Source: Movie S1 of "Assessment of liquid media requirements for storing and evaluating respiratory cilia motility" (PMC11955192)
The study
The author cuts tracheae from adult C57/BL6 mice into small pieces, places them in eight commonly used liquid media (with or without 10% FBS), and measures the number of cells with motile cilia, beat frequency, and the speed and linearity of cilia-generated flow, either at once or after storage.

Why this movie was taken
It shows representative freshly harvested samples, dissected, mounted and imaged immediately in each medium, all without FBS and with no storage. Eight labelled panels in two columns: Saline, DPBS; HBSS, RPMI; M199, DMEM; MEM, L15. Label-free DIC microscopy at 37 °C, 63x oil objective; no fluorescence. The ciliated epithelium lies along the lower part of each panel with the bathing medium above. Small particles in the medium are 0.50 µm microspheres added to report flow. No clock is printed; the methods describe 10 s recordings at 30 fps for cell counts and flow, but the timing of this file is not stated. Scale bar 10 µm.

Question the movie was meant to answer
In freshly harvested tissue, what are ciliary motion and microsphere movement like in each medium, and do they differ between media?

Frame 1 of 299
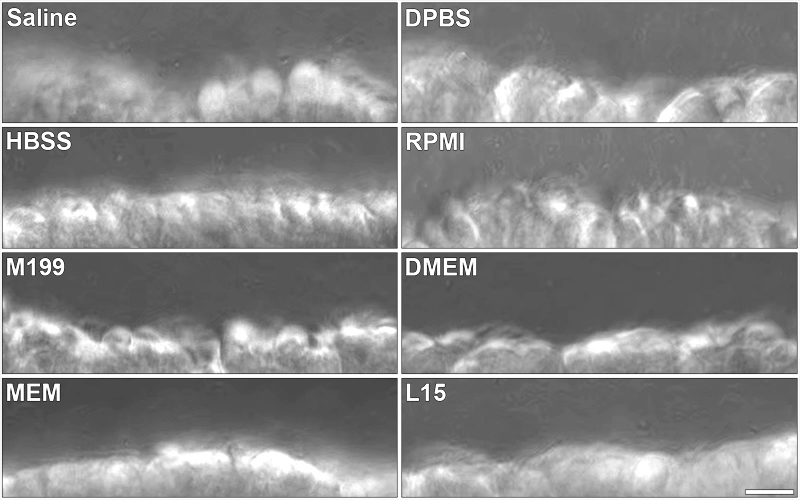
Each panel shows the cut edge of a mouse tracheal epithelium, where multiciliated cells sit among non-ciliated, mostly secretory cells. Each multiciliated cell carries a dense tuft of motile cilia. Dynein motors along the axoneme's microtubule doublets hydrolyse ATP to bend each cilium through a forward stroke and a recovery stroke, and coordinated neighbours drive fluid along the surface. In the living airway this clears mucus; here it should carry the microspheres.

The experiment asks whether the bath alters that motor output. Saline supplies little beyond salt, whereas media such as DMEM or M199 add glucose, amino acids and buffering. Because the cells are fresh, they probably still hold their own ATP and fuel reserves, so beating may initially depend little on outside nutrients.

The epithelium is still present as a continuous or lobed border in all eight baths, and fine ciliary fringes project from it, clearest in HBSS, MEM, L15 and parts of DMEM. Rounded cells bulge from the surface in saline and M199; these could be domed secretory cells or cells swollen by dissection, and one sample cannot blame the medium. Small particles, probably microspheres, are suspended above several epithelia. A single frame cannot establish beating or flow.

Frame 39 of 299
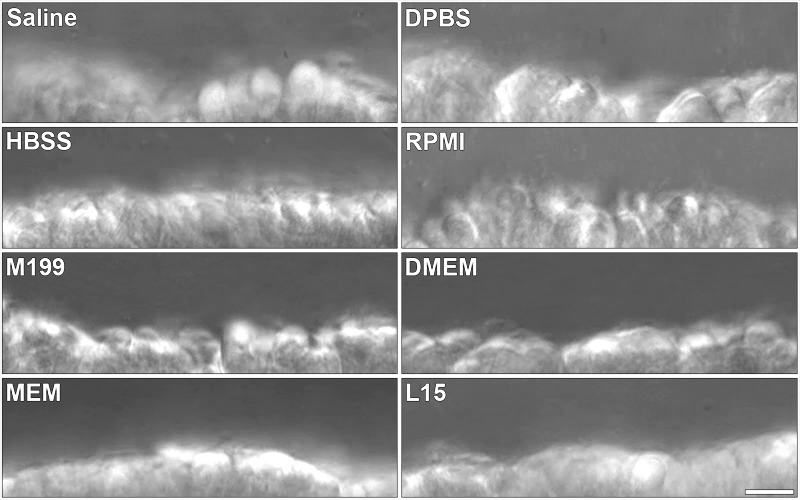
The cilia are bending in all eight baths while the cells that carry them stay anchored. The apical fringe changes shape from one frame to the next in DMEM, RPMI, L15 and DPBS, in the fan beside M199's cleft and in MEM's short tufts; it is fainter over HBSS and over saline's slope, where the tissue is less sharply focused. Cell outlines beneath shift by no more than a fraction of a micrometre, which argues against tissue drift and fits active axonemal beating, with basal bodies probably held firm in the apical cytoskeleton so that dynein-driven sliding bends the shafts rather than rocking the cell. Some fringe movement could still be passive, with still cilia swept by their neighbours' flow.

The bath is being carried along the surface. A microsphere over HBSS glides parallel to the epithelium for nine successive frames, at about 30 µm/s if the file keeps 30 fps, and the beads over every bath show the same net sense of travel. A focus change would not give such ordered paths, so this is flow, most simply driven by the beating cilia.

The rounded cells in saline and M199 keep their size, so they show no ongoing swelling over this interval.

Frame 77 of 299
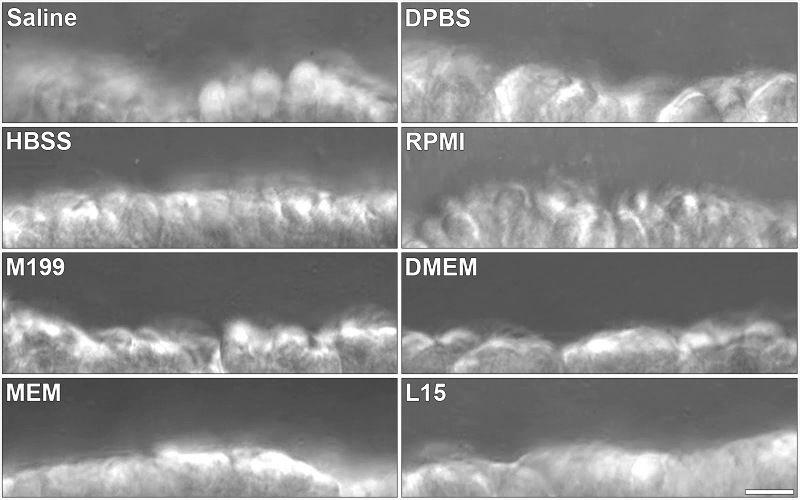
The multiciliated cells keep beating without any visible run-down, and the plain salt baths now show it well. In DPBS a tuft rises and falls over the central mound and the fringe above the far cells ruffles, about as strongly as in DMEM, L15 or RPMI. M199's fine cilia go on fanning beside the cleft, and saline's fringe shifts beside its rounded cells. Even baths with no fuel therefore leave cilia active, as expected if dynein runs on ATP the fresh cells make from their own stores, though tissue this fresh cannot show how long those stores last.

The shapes recur rather than progress, as expected of a cyclic stroke. Fresh mouse tracheal cilia beat at about 20 to 24 Hz in saline, DPBS and L15 alike (PMC13564408), above what 30 frames per second can resolve, so frequency cannot be read here.

Flow is now visible in those salt baths. A dark particle is carried past saline's domed cells and along the slope beyond them at roughly 40 to 50 µm/s, and a bead over DPBS travels over the dip between mounds at about 45 µm/s, assuming 30 fps.

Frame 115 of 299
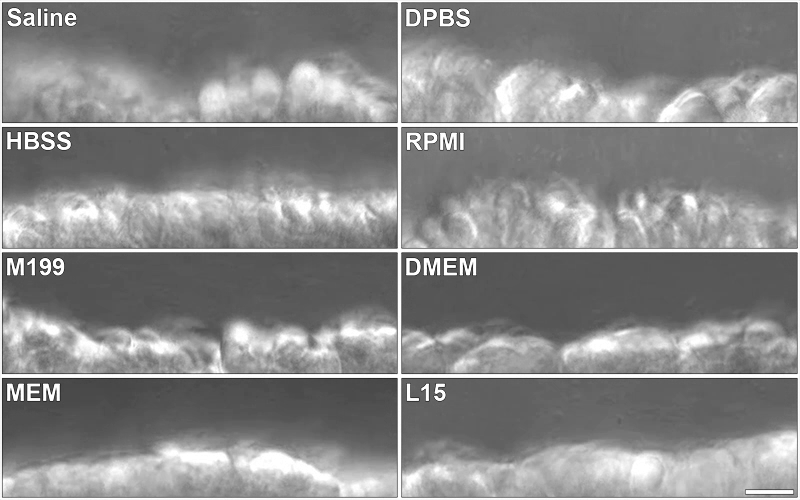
The multiciliated cells are still beating in every bath, and MEM shows the stroke's range: its fringe alternates between lying almost flat along the shoulder of the epithelium and standing in short, angled tufts, over cells that have hardly moved. Fringe movement in DPBS stays as large as in the nutrient-rich media. It is smaller only in saline, where the epithelium is also the least sharply focused. That supports a motor powered mainly by the cells' own ATP at this early stage.

Beating is local. In L15 the cilia sweep across a dip in the surface that was open before, in DMEM a tuft beside a rounded cell straightens across a gap for a frame and then loosens, and in RPMI the fringe reshapes over the cell mounds while the bright ridges between them stay fixed. Those stable ridges are probably cell borders or non-ciliated cells.

Microspheres keep being carried along the surface in one sense in all eight baths, so the separate tufts add up to net transport rather than mere stirring. No medium shows swelling, cell shedding or ciliary arrest.

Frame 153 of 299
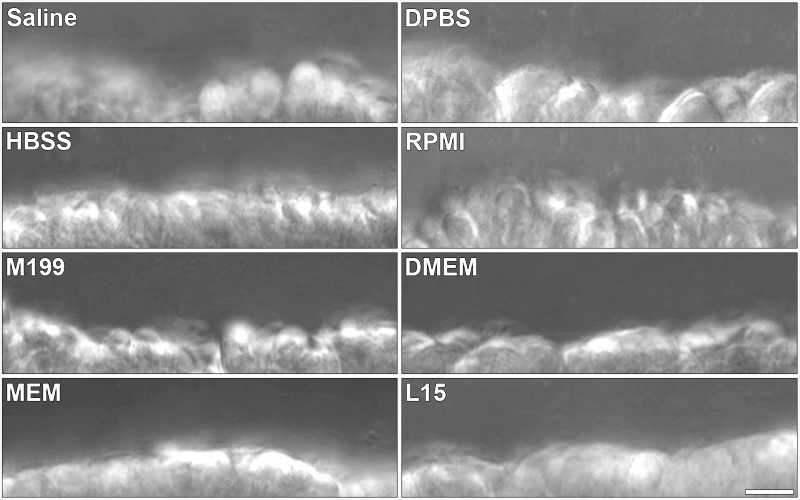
The cilia go on cycling, and the beads show how their work reaches the fluid. In DMEM, cilia beside a rounded cell repeatedly fill and clear the same gap while that cell stays put, as expected of a tuft alternating between stroke positions. Saline's fringe alternates between a diffuse haze and a low arch over its rounded cells, so motor activity persists there.

Over RPMI a bead moves along the surface and dips into the hollow between the two mounds, so flow follows the contour of the tissue at about 70 µm/s if the file runs at 30 fps. Beads that look drawn out across their path change outline from frame to frame while keeping the same course, so their shape is not a trace of flow away from the epithelium. Beside MEM a large, blurred particle is carried down the far slope in the same way.

L15's epithelium has crept about a micrometre against the direction of its beads, without changing shape. Thrust from its own cilia could push a loosely held piece that way, though simple settling is as likely. Bead number reflects supply and focus as well as ciliary output, so it cannot rank the media.

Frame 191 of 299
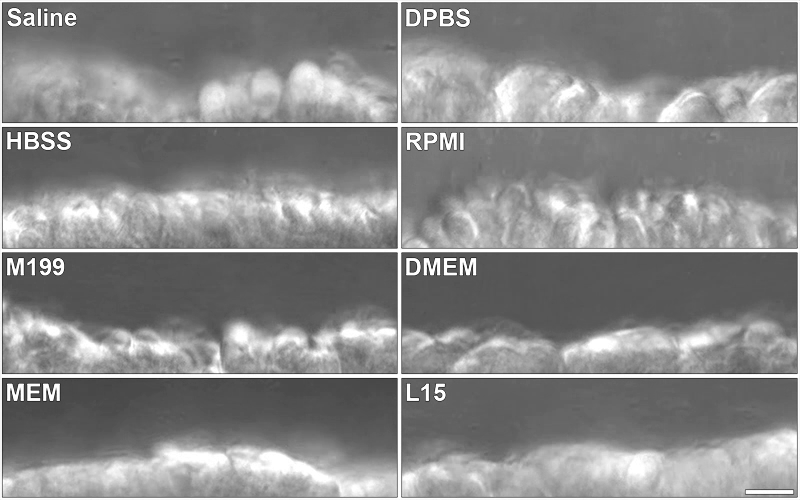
The cilia keep cycling over almost still cells, and steady carriage of particles shows that their strokes add up to one-way flow. A microsphere over DMEM crosses above the dip for more than ten frames at about 30 µm/s, assuming 30 fps, drifting a little away from the surface, and the blurred particle beside MEM's slope leaves by the downstream edge of the view. Neither simply fades from focus. Over saline, dark particles travel past the domed cells in the same sense, so cilia in the plainest bath probably still pump as well as move. Beads over RPMI look compact at some moments and drawn out or curved at others while following the surface, so outline is a poor guide to flow there.

In RPMI, cilia above one mound gather into a band lying along the surface and then spread back into a loose fringe, as if neighbours bend together, though their phase cannot be read. DPBS's haze in the dip between mounds comes and goes, and the fringe over its mounds keeps ruffling. Saline's cilia change from a low arch to a ruffled tuft. No sample shows run-down.

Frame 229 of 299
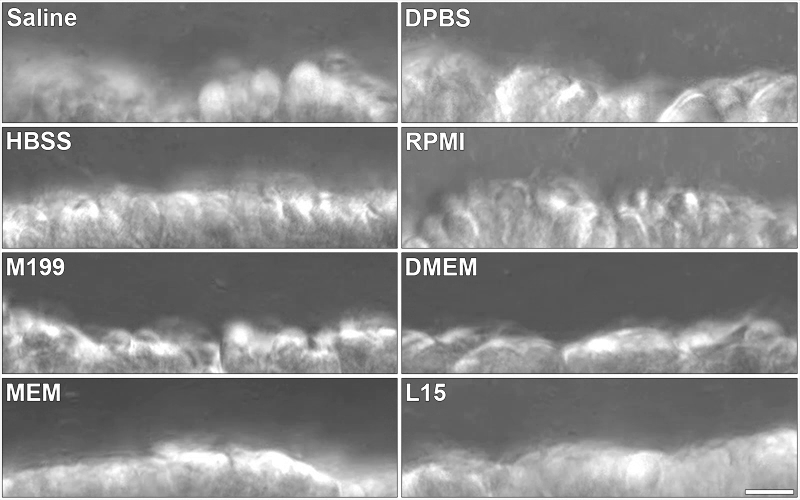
The multiciliated cells continue to beat, and in DMEM a tuft acts as a unit again and again. Cilia beside the rounded cell extend together as a slanted, nearly straight bundle across the gap, loosen within a frame or two, and return to the same posture several times in this interval, most sharply at its end, while that cell stays in place. Such bundling is expected when one cell's basal bodies point the same way and fluid couples neighbouring shafts. The bundle leans the way the beads above it travel. In other motile cilia, the power stroke is the more extended phase and recovery bends closer to the surface, so this could be a power-stroke posture, but the stroke is too fast to follow here.

In L15 the ruffled fringe at the lower end of the slope now lies flatter, and saline's tuft still reshapes beside unchanged domed cells. A faint particle over M199 is carried towards the cleft at roughly 30 to 40 µm/s, and a bright bead over RPMI runs along above the mounds at about 65 µm/s, if the file keeps 30 fps. Flow therefore continues, with no run-down in any bath.

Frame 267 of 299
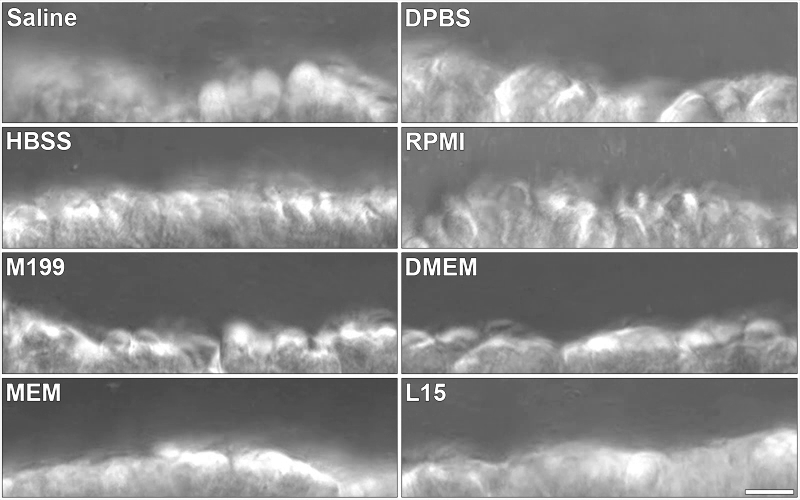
The multiciliated cells still show no run-down, and DMEM's straight bundle proves to be a recurring phase. Cilia beside the rounded cell drop out of that slanted posture almost at once, take it up again briefly a few times, and end as a low, loose fringe, while across the dip on the far side of the epithelium another tuft straightens briefly and then softens into an arch. Short-lived, repeated extension in separate tufts fits a passing phase of the beat and argues against cilia stuck together by mucus, though the stroke direction remains unread. M199's cilia fan above the cells farthest from the cleft, and saline's tuft lies as finer streaks along its slope, with its domed cells unchanged.

RPMI shows that the flow moves larger loads too. An irregular particle, bigger than single microspheres and probably a bead clump or debris, travels along above both mounds at about 65 µm/s if the file runs at 30 fps, nearly in a straight line. Over DMEM a bead moves the same way at only about 25 µm/s. Ciliary drive is the simplest cause of both, but the beads' height above the cilia is unknown and may explain the difference.

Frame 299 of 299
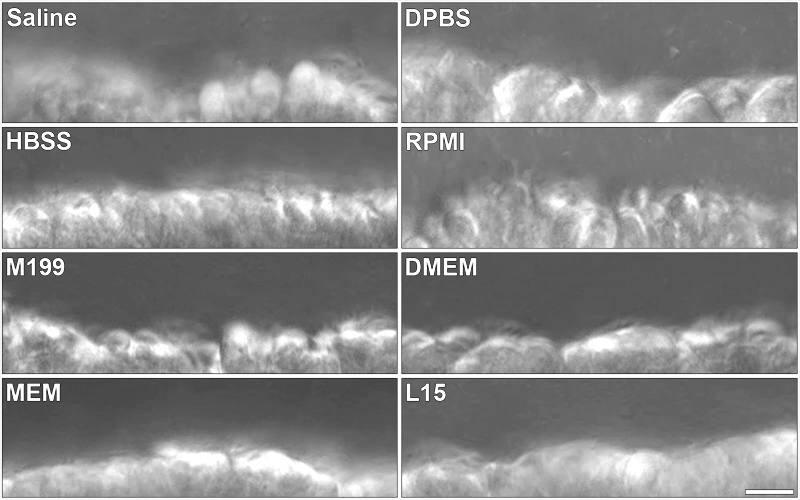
The multiciliated cells are still beating as the recording ends, and the size of the fringe movement has not fallen in any bath. In RPMI, cilia over one mound spread low along its crown, then finish as upright strands, while the bright cell borders beneath hold still. In DMEM, the fringe over the broad mound resolves into slanted streaks, and L15's fringe by the dip flattens and loosens again.

Transport is plain to the end. An angular particle over DPBS, probably a bead clump or debris, is carried some 24 µm along above the dip in 13 frames, about 55 µm/s at 30 fps, and a similar one close above L15's epithelium passes at well over 100 µm/s before leaving its place. DPBS has no sugar or amino acids, so its cilia are probably pumping on the cells' own fuel.

Overall, fresh cells beat and move fluid in nutrient-rich media and in plain salts alike, as expected if their own ATP and fuel suffice at first. Saline's fringe looks weakest, but poor focus could explain that. Bead speeds differ between fields, yet one field per bath cannot rank the media.

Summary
Multiciliated cells of mouse trachea turn ATP into fluid movement: dynein bends each cilium, the cell body anchors it, and tufts together push the bath along the surface. Across 299 frames (about 10 s if the file keeps the 30 fps of the methods), the cilia changed shape in all eight baths from the first frames, and the size of that movement did not fall by frame 299. It was about as large in DPBS as in DMEM and smallest in saline, where the tissue is poorly focused. A DMEM tuft straightened repeatedly into a slanted bundle (for example frames 195, 222, 228 to 229, 245 and 266), loosening within a frame or two each time, as expected of a recurring beat phase. Microspheres and debris were carried one way along the epithelium in every bath. The domed cells in saline and M199 kept their size and no bath showed shedding. L15's tissue crept about 1.7 µm against its flow. Fresh cells probably run on their own ATP and fuel at first, although the movie does not measure energy supply.

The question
The movie answers this largely. Freshly harvested cilia move in all eight media, and all eight show directed bead transport along the surface. Typical speeds at 30 fps are roughly 25 to 35 µm/s over saline, HBSS, M199 and DMEM, 50 to 60 over DPBS, RPMI and MEM, and near 90 over L15. Clear single paths include HBSS (frames 1 to 9), DPBS (53 to 59 and 286 to 299), RPMI (258 to 268) and DMEM (169 to 180). In the companion movie of tissue stored 12 h at 4 °C, the saline sample shows no net bead transport, so the flow over fresh saline tissue is not simply a feature of that bath. Beat frequency cannot be read, because fresh tracheal cilia beat at about 20 to 24 Hz (PMC13564408), too fast for 30 fps. The speed differences cannot be credited to the media: each has one field, and bead height, tissue shape and ciliated cell number vary. In a later study by the same author, replicate fresh samples in saline, DPBS and L15 with serum did not differ significantly in frequency or flow (PMC13564408).

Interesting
First, the DMEM tuft extends again and again as one straight bundle, leaning the way the beads travel, suggesting that cilia on one cell, or on close neighbours, are aligned and fluid-coupled. I am fairly sure of the repeated bundling and unsure that it is a power stroke. High-speed imaging, then basal-foot staining of the same cells, would test this.

Second, smooth domed cells bulge from the surface in saline and M199 and keep their size throughout. They could be secretory cells, or cells that swelled or blebbed during dissection before recording began. Their stability is clear but their identity is a guess. Staining for SCGB1A1 and acetylated tubulin, with a viability dye and time-lapse from the moment of cutting, would separate these.

Third, DMEM and L15 show similar amounts of fringe movement, yet beads over L15 travel about three times faster. Visible beating may therefore predict flow poorly: efficient flow also needs well-polarised cells (PMC8008965), and beads nearer the cilia should move faster. My confidence in the speed gap is good and in its cause low. Tracking beads at known heights, with high-speed beat recordings and polarity staining of the same field, would test it.

